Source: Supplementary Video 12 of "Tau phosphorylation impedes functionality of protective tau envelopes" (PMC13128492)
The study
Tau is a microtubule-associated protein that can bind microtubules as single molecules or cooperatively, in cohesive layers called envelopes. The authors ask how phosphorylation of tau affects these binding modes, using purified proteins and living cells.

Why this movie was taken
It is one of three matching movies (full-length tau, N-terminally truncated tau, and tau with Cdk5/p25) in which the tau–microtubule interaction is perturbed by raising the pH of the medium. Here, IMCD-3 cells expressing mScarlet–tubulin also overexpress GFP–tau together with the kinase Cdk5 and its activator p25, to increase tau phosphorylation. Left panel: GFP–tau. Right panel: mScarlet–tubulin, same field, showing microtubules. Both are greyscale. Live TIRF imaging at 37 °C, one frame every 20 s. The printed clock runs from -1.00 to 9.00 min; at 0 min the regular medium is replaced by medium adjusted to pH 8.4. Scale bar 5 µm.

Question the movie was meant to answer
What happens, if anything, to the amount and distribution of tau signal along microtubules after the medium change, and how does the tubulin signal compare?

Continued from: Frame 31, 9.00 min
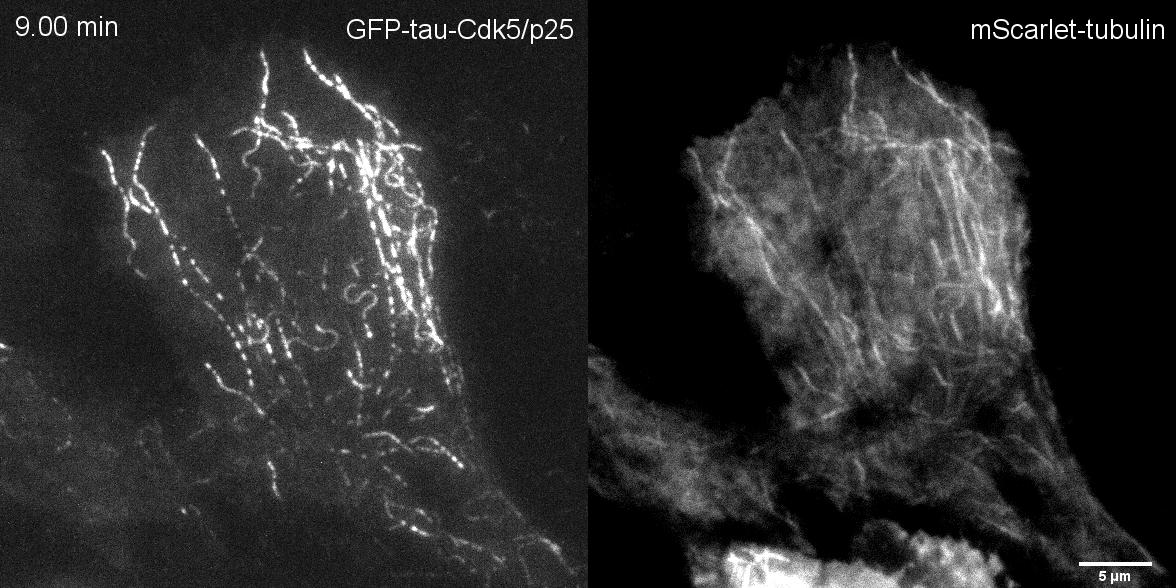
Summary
Tau sits on microtubules through reversible binding, partly charge-based, either as single molecules or as cohesive patches. At -1.00 min, despite Cdk5/p25, tau coats most visible microtubules along much of their length. Within 20 s of the switch to pH 8.4 (by 0.33 min), roughly 80–90% of the bound signal leaves the lattice and fills the cytoplasm, with total tau unchanged, while tubulin still forms filaments. Short tau patches remain. From about 1.00 min these strengthen, and tau is back near its starting bound signal at 1.67 min and above it by 2.67 min, although the medium is unchanged; the cell has probably begun correcting its internal pH. Part of the gain is refocusing. Bound signal in the main cell pauses around 3 min, then climbs to about twice baseline by 6.00 min as loops open into aligned strands. From 6.00 to 9.00 min tau holds a patchy balance, with beads and gaps persisting on some strands, while microtubules keep buckling, straightening and, at the upper margin, extending. The neighbouring cell instead loses its regained tau after 4.33 min.

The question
Alkaline medium rapidly removes most microtubule-bound tau, leaving sparse patches (0.33–1.00 min). Binding then recovers selectively and, in the main cell, overshoots in amount, yet ends as bright segments separated by gaps, more beaded than at -1.00 min. Tubulin dims and the field shifts by about 1 µm at the exchange, but the dimming began earlier and filaments persist, some recognisably the same ones now bare, so wholesale microtubule loss does not explain tau's release. Visible tubulin filaments later recover too, by much less than tau. The movie answers the question clearly for distribution and reasonably for amount, though focus changes and saturated signal limit exact figures. In the matching movies, full-length tau also leaves patches and starts recovering by about 1.33 min, whereas N-terminally truncated tau turns fully diffuse and regains faint filaments only from about 3–4 min. So patch retention appears to need tau's N-terminus and is not abolished by Cdk5/p25. That rests on one movie per condition. None measures cytoplasmic pH or phosphorylation, or proves the patches are envelopes; a same-pH medium exchange is still needed.

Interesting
1. Tau returns brighter and more segmented than before: about twice the bound signal, while tubulin filaments gain far less. Released tau may reassemble from separate nuclei, prefer particular lattice states, or be drawn from deeper in the cell. Discontinuous tau along microtubules, consistent with envelopes, has also been reported in living U-2 OS cells after taxol (PMC13619133). I am confident of the pattern, unsure of the cause. FRAP of beads and gaps, and repeating the challenge on purified microtubules, could separate these.

2. The neighbouring cell regains some tau by 3.67 min, then loses nearly all of it, while the main cell stays well coated. On one long filament the coat disappears between 5.00 and 7.00 min while tubulin still marks the path, which points to tau release. The cell's tubulin haze also falls steadily, so movement out of the TIRF field contributes. Cells may differ in pH recovery, kinase level or tau dose. Confidence is moderate; a pH sensor, phospho-tau staining and volumetric imaging would test it.

3. Looped microtubules become long aligned strands, and some tau-coated ends advance a few micrometres per minute toward the upper margin. Altered motor forces, polymer growth or tau bundling could be responsible. The movement is clear, its mechanism uncertain. EB3 tracking, tubulin speckles and dynein or kinesin-1 inhibition would distinguish growth from sliding.

